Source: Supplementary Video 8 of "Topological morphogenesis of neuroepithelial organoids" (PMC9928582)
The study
The authors grow neuroepithelial organoids from mouse embryonic stem cells (E14 line) as free-floating aggregates, with or without retinoic acid (RA), and measure the shape and topology of their internal epithelial surfaces over time.

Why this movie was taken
It is part of the surface-geometry analysis, in which curvature measured on the reconstructed surfaces is used to estimate bending energy. One organoid treated with 250 nM RA at day 2 was labelled with SiR-actin and imaged live by light sheet microscopy (z stacks at 3 µm intervals, 200 µm depth). The frames are not raw fluorescence: they show computed triangular meshes of the apical surfaces, which enclose the lumens; the organoid's outer boundary is not drawn. Colour gives local mean curvature H, from blue (low, -0.020 per µm) through white (0.030) to red (high, 0.080). Single panel; one stack every 30 min; printed clock in hours (after RA treatment, according to the paper), from 3.5 to 49.5 h. No scale bar.

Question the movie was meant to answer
How do the apical surfaces and their mean curvature behave between day 2 and day 4 in an RA-treated organoid?

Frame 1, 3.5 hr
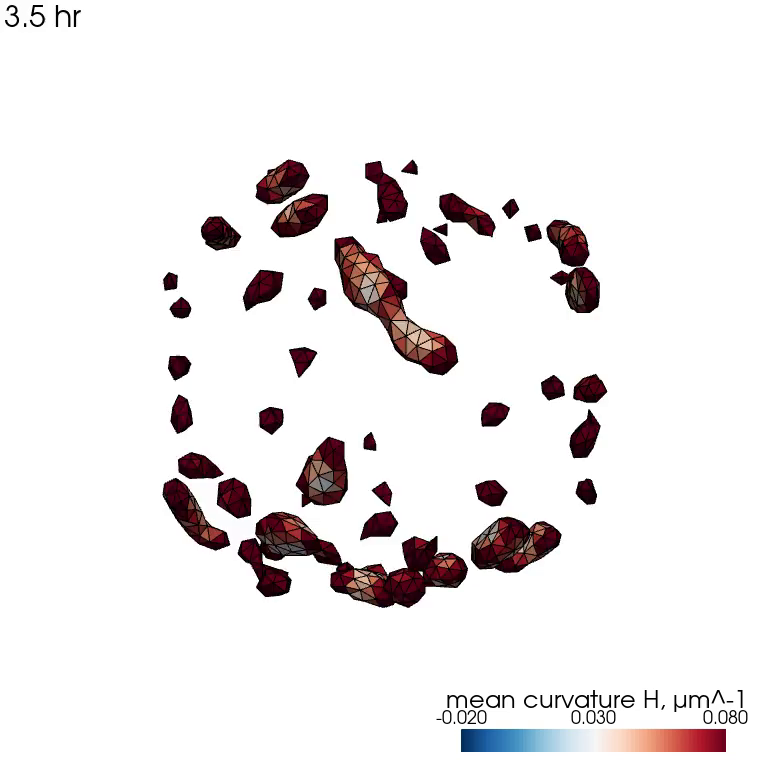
The organoid is a ball of mouse embryonic stem cells turning into neuroepithelium. As such cells polarise, they generally gather actin and tight junctions at their apical ends, which face inward around fluid-filled lumens, while their basal sides face neighbouring tissue or the outside. Each closed mesh here is therefore an apical surface wrapped around one lumen, and the cells themselves fill the undrawn space between. Many separate lumens can become one continuous epithelial surface only by changing topology, through fusion of lumens or of the epithelia between them. Retinoic acid, a neural patterning signal, was given at day 2; the experiment asks how these surfaces then merge, grow and bend.

At 3.5 h the tissue is polarised but fragmented: dozens of separate apical surfaces, many lying near the periphery in this projection, suggest that cells set up polarity at many sites independently. Most are tiny and at the top of the curvature scale, which for a sphere means a radius of about 12 µm or less; the smallest span so few triangles that their exact values are unreliable. A few larger, elongated lumens have flatter flanks between tightly curved ends. The longest, near the middle, narrows at a waist, perhaps where two lumens joined, though one frame cannot show that.

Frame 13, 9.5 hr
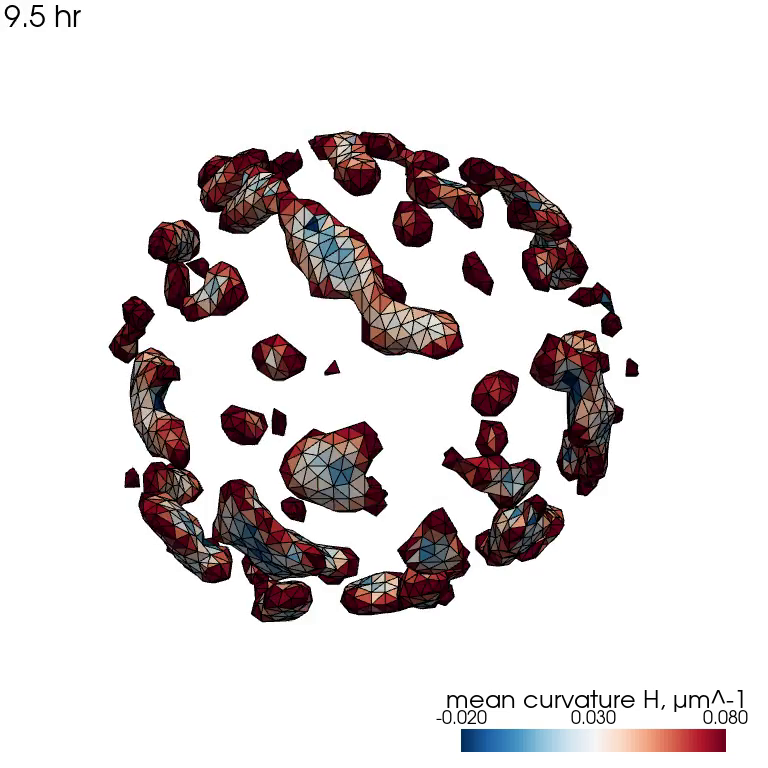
The apical surfaces are enlarging and flattening, probably as cells add apical membrane and recruit neighbours to each polarised sheet while fluid enters the lumens. The safest evidence is the compact lumen in the lower middle: it broadens gradually, and its face falls from mid-scale curvature to low values, mostly still positive. Across all visible facets the median falls from about 0.056 to 0.044 per µm. The long lumen also thickens and flattens, and its two lobes stay joined at the waist, so that bridge is a stable continuity.

Near the periphery, scattered small lumens give way to longer, curved ones, some with near-zero or negative curvature on their inward-bent sides. Fusion of neighbours would produce this, but so would elongation. Most of the abrupt step from 8.0 to 8.5 h is surface detection: the outlines gain over half their area while the matching actin signal rises about 5%. A similar doubling at 4.5 h reversed by 5.5 h. Many small, tightly curved lumens remain, so the epithelium is still fragmented. The long lumen's outer end now meets a neighbour in projection, which does not prove fusion.

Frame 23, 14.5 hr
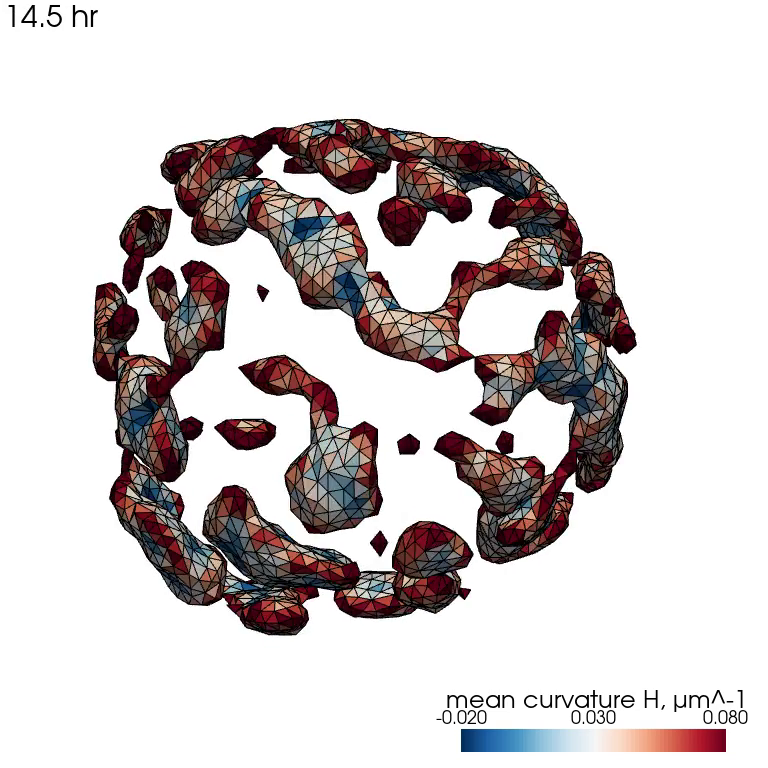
Separate lumens are now joining, so the apical epithelium is becoming a branched network. The clearest case is the small lumen above the compact one: it lengthens toward its neighbour over about two hours, and from 14.0 h a narrow tube connects them. The authors' actin recording of this organoid shows a thread of apical actin in the same place, which supports a real connection. The long lumen's inner end gains a similar bridge to a peripheral lumen by 13.5 h, which is still there at 14.5 h. Its contact with the lumen on its other side spans 12.0–14.0 h but is absent at 14.5 h, so that link is unsettled, but that lumen has joined the peripheral group beyond it through a widening junction.

The new necks have high positive curvature because they are thin tubes, while low or negative patches mark some older waists and junctions, as expected where a neck widens into a saddle. Cells between lumens probably rearrange and align their apical faces until the cavities open into each other, but cell boundaries are not shown. The long lumen's outer contact now looks smooth and broad, favouring true fusion over overlap.

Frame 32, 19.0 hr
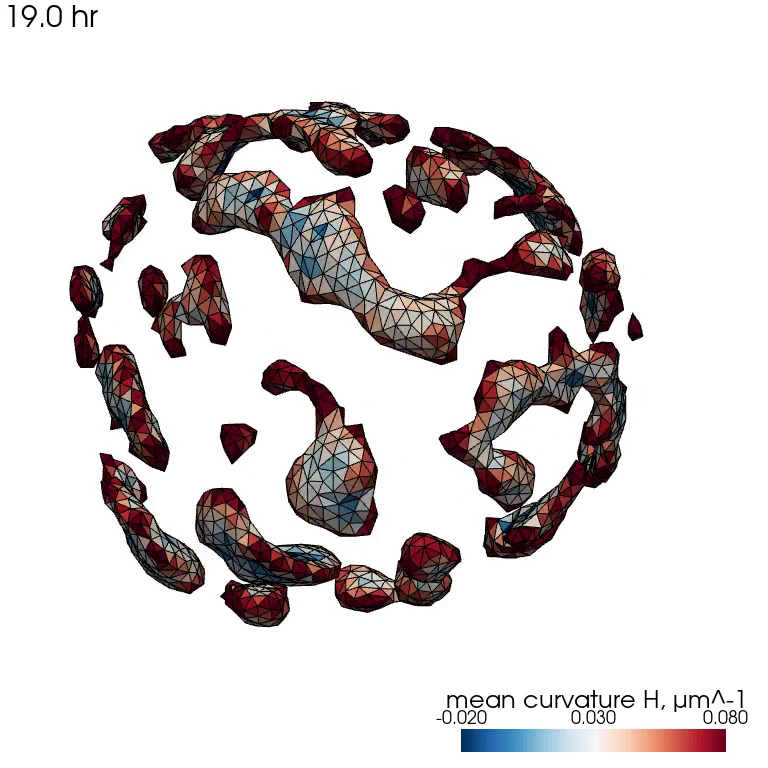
The larger apical surfaces are consolidating, while the thin links between them sit at the limit of surface detection. The long lumen stays continuous and its inner waist smooths, the strongly negative patch there giving way to low positive curvature. A plausible reading is that cells around the neck rearrange and add apical membrane, so the fused lobes become one wider tube.

All the surfaces thin together at 15.5 h, recover at 16.0 h and thin again from 16.5 h, losing over a quarter of their outline area each time while the actin signal keeps rising. The breaks in thin necks that follow are therefore mostly not tearing. The compact lumen's tube is drawn broken from 16.5 to 18.5 h and whole at 19.0 h, yet its actin thread is unbroken throughout, so the lumens probably stayed fused. Actin likewise spans the long lumen's side bridge when it is drawn broken at 18.5 h. The widening peripheral junction opens at 16.5–17.5 h, and the actin there leaves its state unclear.

At 19.0 h that same peripheral lumen suddenly joins the one beside it in a broad arch, a candidate fusion that must persist to count. Elsewhere, one small lumen holds a forked shape from about 16.5 h.

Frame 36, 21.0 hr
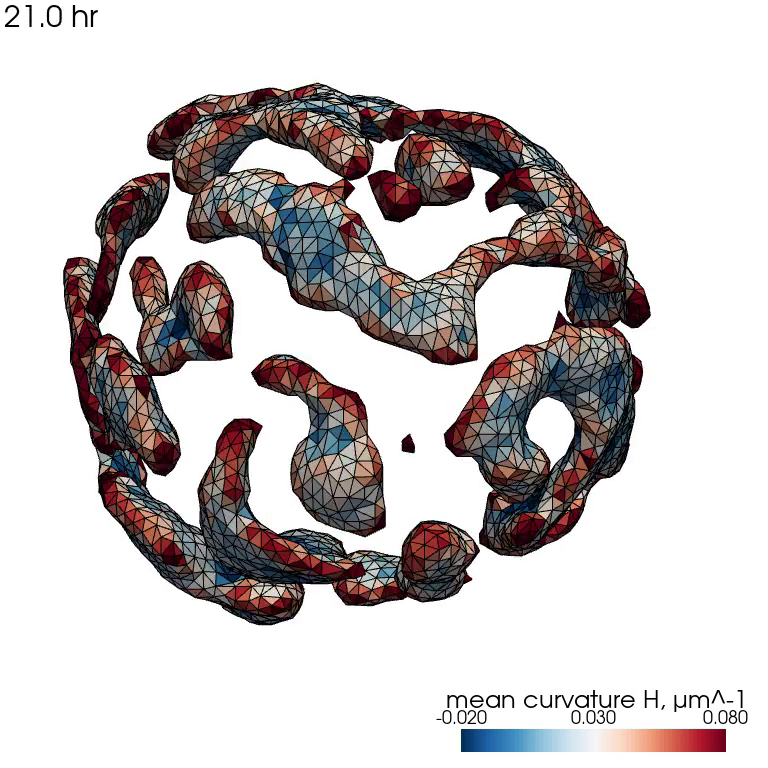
The apical network is coalescing, although most of the apparent gain is a step in surface detection. Between 19.5 and 20.0 h all the surfaces thicken together and their outline area jumps by over a third, while the actin signal from the same organoid rises by only about 1%. The thicker outlines hold to 21.0 h, so links near the detection limit are now drawn that may have existed before.

The broad arch first seen at 19.0 h persists and thickens, and actin bridges its arms, so it now counts as a likely fusion. Its arms curl around a gap like a ring, but the near arm's tip appears to lie in front of a curved lumen behind it, so projection overlap could close that loop. A true loop would be a handle, formed when an epithelium joins to itself. The forked lumen has joined its small neighbour, leaving a negative-curvature saddle between them, and an isolated lumen was apparently absorbed as the upright arm of the one beneath it.

The long lumen's side bridge, drawn broken at 19.5 h although actin still spans it, returns wider and less curved, as expected of a maturing neck. Its contact with the ring lasts only from 20.0 to 20.5 h, so it remains unsettled.

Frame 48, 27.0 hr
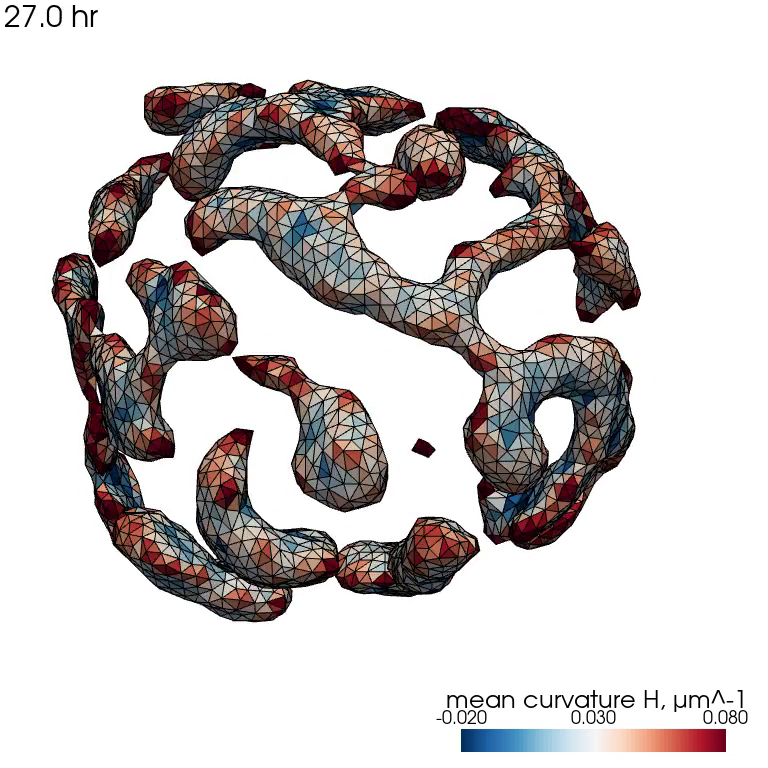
The epithelium is fusing lumens into a larger branched apical network, and the long lumen is its hub. Its contact with the ring, unsettled until now, is back by 22.0 h, narrows almost to a point at 23.5 h and is broad from 24.5 through 27.0 h, so it now counts as a likely fusion. The neck becomes a smooth tube of moderate curvature, as expected if cells around it align their apical faces and settle into one continuous sheet. The side bridge also persists.

The forked lumen joins the peripheral lumen below it from about 24.0 h, and that junction widens. Its bridge to the long lumen's outer end spans 22.5–26.0 h but is gone at 26.5 and 27.0 h, and the compact lumen's tail touches the forked lumen only at 23.0 h. A small lumen next to the long peripheral arch outside the long lumen switches partners similarly, so these links remain marginal. Gaps also reopen along the periphery, perhaps through detection loss in thin lumens.

The long lumen's low-curvature patches become paler and more even, suggesting that its walls are smoothing toward a uniform tube.

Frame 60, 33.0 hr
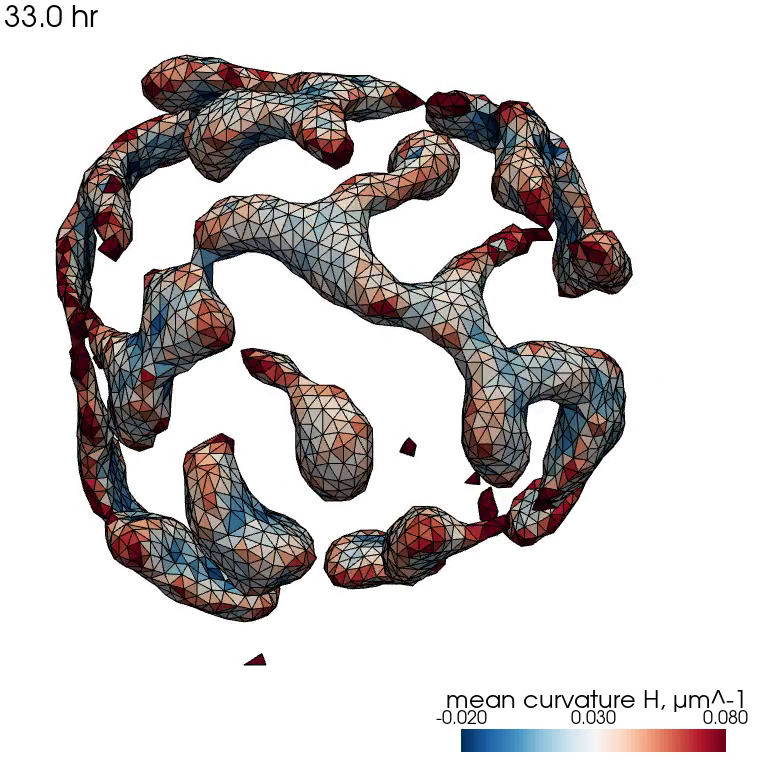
The long lumen is gaining stable partners, so the apical epithelium is becoming more connected through this hub. Its outer end rejoins the forked lumen at about 27.5–28.0 h and the bridge is present through 33.0 h, so a link I called marginal now counts as a likely fusion. The neck shifts from mostly positive to low or negative curvature, as expected if surrounding cells shape it into a saddle. The round lumen beside the outer peripheral arch also joins the long lumen's branch, with continuous actin along the arm from 31.0 h, while its link to the arch is lost by 32.0 h.

Not every connection matures. The side bridge thins to a highly curved strand that barely reaches its neighbour at 33.0 h, though actin still spans it. The ring opens at its lower end, so it was either closed by a fragile link or only by overlap, and a handle there is not supported. From about 30.0 h the lumen behind that end is joined by a thin, tightly curved strand to the lumen beneath. The compact lumen touches the forked one only at 27.5–28.0 h and remains separate, and the elongated lumen below makes a similar brief contact at 28.0–28.5 h.

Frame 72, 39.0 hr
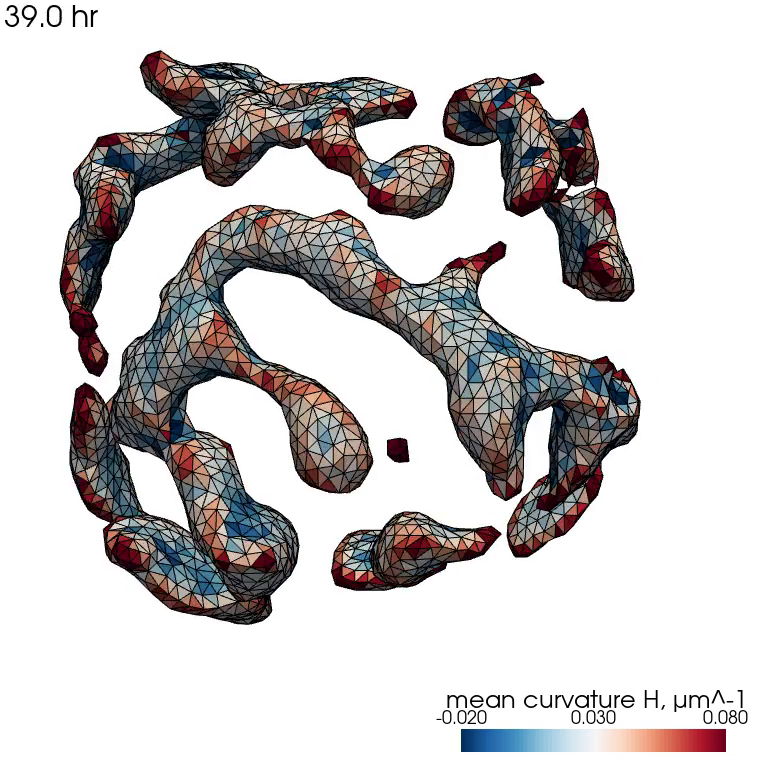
The long lumen's network is taking in its neighbours by fusion, so more of the apical epithelium is becoming one continuous surface. The compact lumen, separate at 33.0 h, meets the forked lumen at 33.5 h through its thin tail, and the bridge persists to 39.0 h with an actin thread clear by 35.0 h. The elongated lumen below the forked one makes contact at 35.5 h and stays joined, so both are likely fusions. The older neck between the long and forked lumens widens markedly into a smooth tube, its saddle blending into low positive curvature, probably as cells add apical surface and relax the tight bends.

The round lumen changes partner. Its arm to the long lumen is gone at 35.5 h as a peripheral branch reaches it. It is drawn touching both around 37.0–37.5 h, but without a matching actin strand, and then stays only with the branch. The side bridge loses its partner in earnest: it last touches at 35.5 h, its actin is broken by 36.0–37.0 h, and the remaining stub shortens, so it appears to be retracting. Peripheral gaps come and go, and those breaks remain uncertain.

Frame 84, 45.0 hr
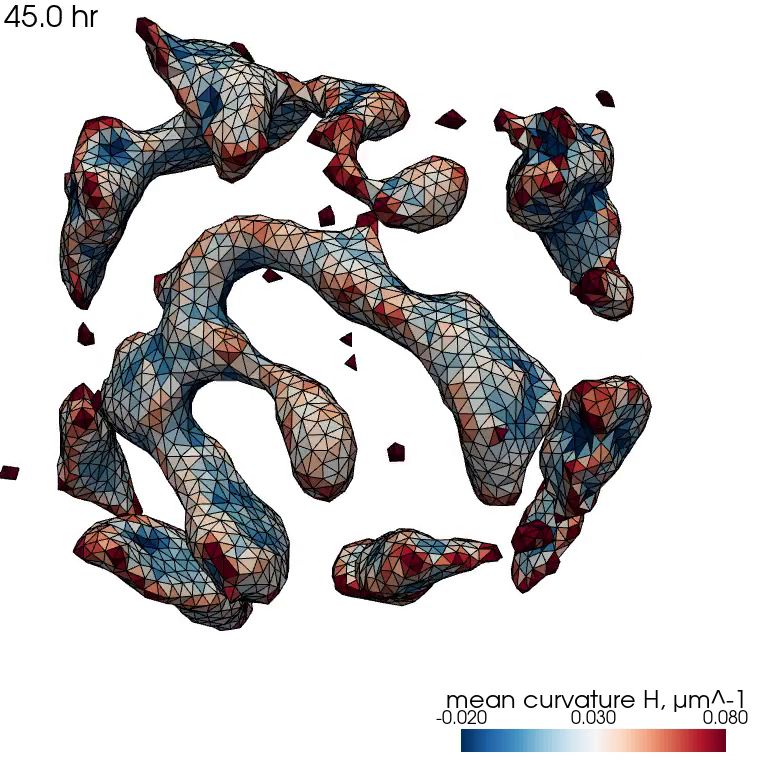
The long lumen's established necks keep maturing while its link to the ring weakens, so the network consolidates without steadily gaining partners. The compact lumen's neck thickens and loses its tight curvature, and the junction with the elongated lumen below the forked one becomes a broad tube. Cells there are probably adding apical surface and relaxing the bends. The side-bridge stub shrinks into a smooth shoulder, supporting retraction.

The ring's neck narrows abruptly at 40.5 h, fluctuates around a near-point contact and looks parted by 45.0 h, so my "likely fusion" there was too confident: either the neck pinched or a thin link fell below detection. The ring's strand to the lumen beneath is drawn from 39.5 to 44.5 h, apart from a gap at 40.5 h, then lost. Actin still runs along it at both breaks, so those are probably detection loss. The outer peripheral arch and the lumen below it merge into one broader surface.

The round lumen is drawn apart from its branch at 44.0 h, returns, and now meets a peak from the long lumen. No actin strand lies in that contact, so it is a weak candidate for fusion. The scattered specks, one outside the main cluster, are probably detection noise rather than new lumens.

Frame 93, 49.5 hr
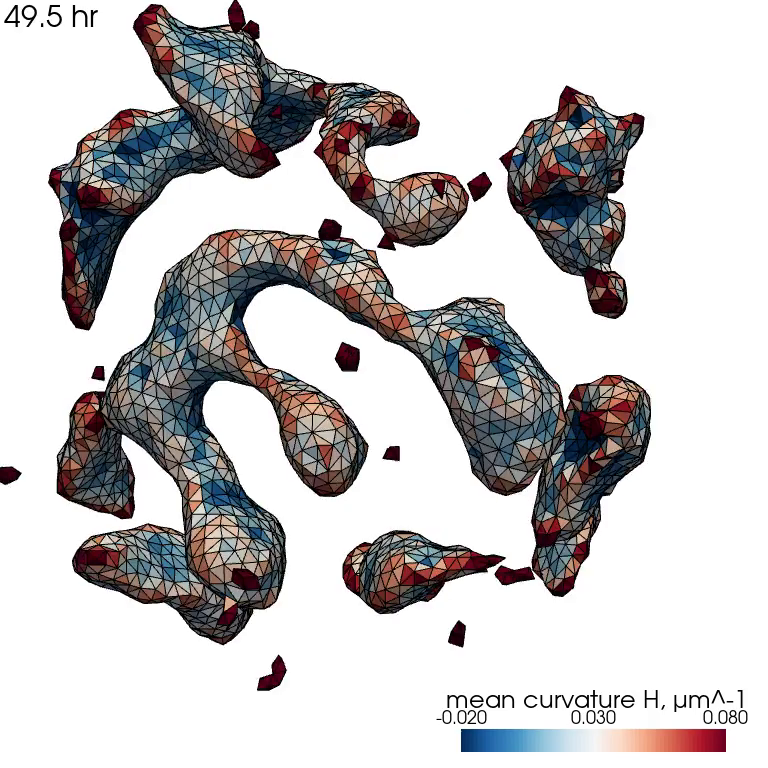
Retinoic acid-treated neuroepithelium ends this recording partly fused: the long lumen keeps its mature branches, while its newer contacts fail to settle. Its bridge to the round lumen lasts through 46.5 h but is gone at 47.0 h. The peak then subsides into the tube, so that candidate fusion did not persist, and the round lumen stays with its branch.

The ring rejoins the long lumen through a junction that is broad and low in curvature at 46.5–47.0 h. The junction then narrows, survives at 48.5–49.0 h as a thin bridge beside a notch, and looks parted only at 49.5 h, so the parting at 45.0 h was not final and this one may not be either. Apical faces here may sit so close that segmentation sometimes merges them across a thin layer of tissue, though transient opening is possible. The ring's thin link to the lumen beneath is drawn again at 48.5–49.0 h and broken at 49.5 h.

The compact and forked lumens' necks hold, with low to moderate curvature. The long lumen's end near the ring rounds beyond a clearer waist, possibly from local fluid accumulation or apical growth. Several separate lumens remain, so fusion is incomplete.

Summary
Mouse neuroepithelial cells polarise around many separate lumens, and their apical surfaces become continuous only by changing topology. At 3.5 h the organoid holds dozens of small, tightly curved apical surfaces and one long, waisted lumen. By 9.5–14.5 h the surfaces enlarge, flatten and begin to link, probably as cells add apical membrane, realign and let fluid in. From about 19 to 27 h coalescence increases, and the long lumen becomes a hub. It joins the forked lumen lastingly from about 28 h, then gains the compact lumen (33.5 h) and an elongated lumen (35.5 h) through it. These necks persist, and several widen into smooth tubes. After 20 h the outlines' projected area changes little, so this later phase is mainly reconnection and smoothing.

Other links fail. The side bridge parts around 36 h and shrinks to a stub, and the ring's connection, present from 22 h, is lost, regained and parted again at 49.5 h. Whole-surface jumps at 4.5, 8.5, 15.5–16.5 and 20.0 h are detection steps: the actin recording of the same organoid shows no matching jump, and threads of actin persist across several drawn breaks. At 49.5 h one branched apical surface dominates, but several large surfaces remain separate.

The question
The movie answers this partly. Apical surfaces become fewer, larger and more connected, while the median curvature of visible facets falls from about 0.056 (3.5 h) to 0.042 (14.5 h), 0.037 (27 h) and 0.032 per µm (49.5 h). Truly negative values never exceed about 3% of the visible area in the sampled frames and lie mainly at junctions and inward bends; high values persist at tips, thin necks and specks. This probably means that fusion and growth relax tight bends. The companion movie of an untreated organoid ends differently: its apical surface becomes a broad, perforated shell with a median near 0.021 per µm, whereas this one stays tubular and branched. With one organoid each, that difference fits an RA effect but does not establish it. Bending energy, exact fusion counts and genus are not shown, and projection and fluctuating detection blur individual events. The actin movie prints a clock about 3.5 h later for the same surfaces, so absolute hours are uncertain, though intervals are not.

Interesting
1. The compact lumen stays a rounded bulb on a narrow neck for some 16 h after joining. If fluid is shared, pressure alone may not set lumen shape; local epithelial stiffness or tension could. In pancreatic organoids, low pressure with fast proliferation gives narrow, interconnected lumens (PMC12807866). Moderately sure of the shape, unsure of the cause. Inject dye to test continuity, then laser-cut apical actin at the neck.

2. Some necks widen while others thin and break. The compact lumen's tube kept its actin thread and thickened, whereas the side bridge lost its thread and retracted. Widening may require enough cells to align across the junction, with thin necks pinching under actomyosin tension. In mouse epiblast models, lumens fuse by cell motion with negligible pressure (PMC12238380), so cell movement may decide these fates too. Moderately sure the fates differ; some breaks are detection loss. Image ZO-1, membranes and myosin at higher resolution, and inhibit ROCK.

3. The dominant network looks tree-like, without a lasting handle; the apparent ring opened. The untreated surface instead keeps windows, as expected of a surface with handles. RA may favour fusion between separate lumens over fusion within one surface. Low confidence, because projection hides loops. Compute the genus of each mesh over time, across several organoids with and without RA.

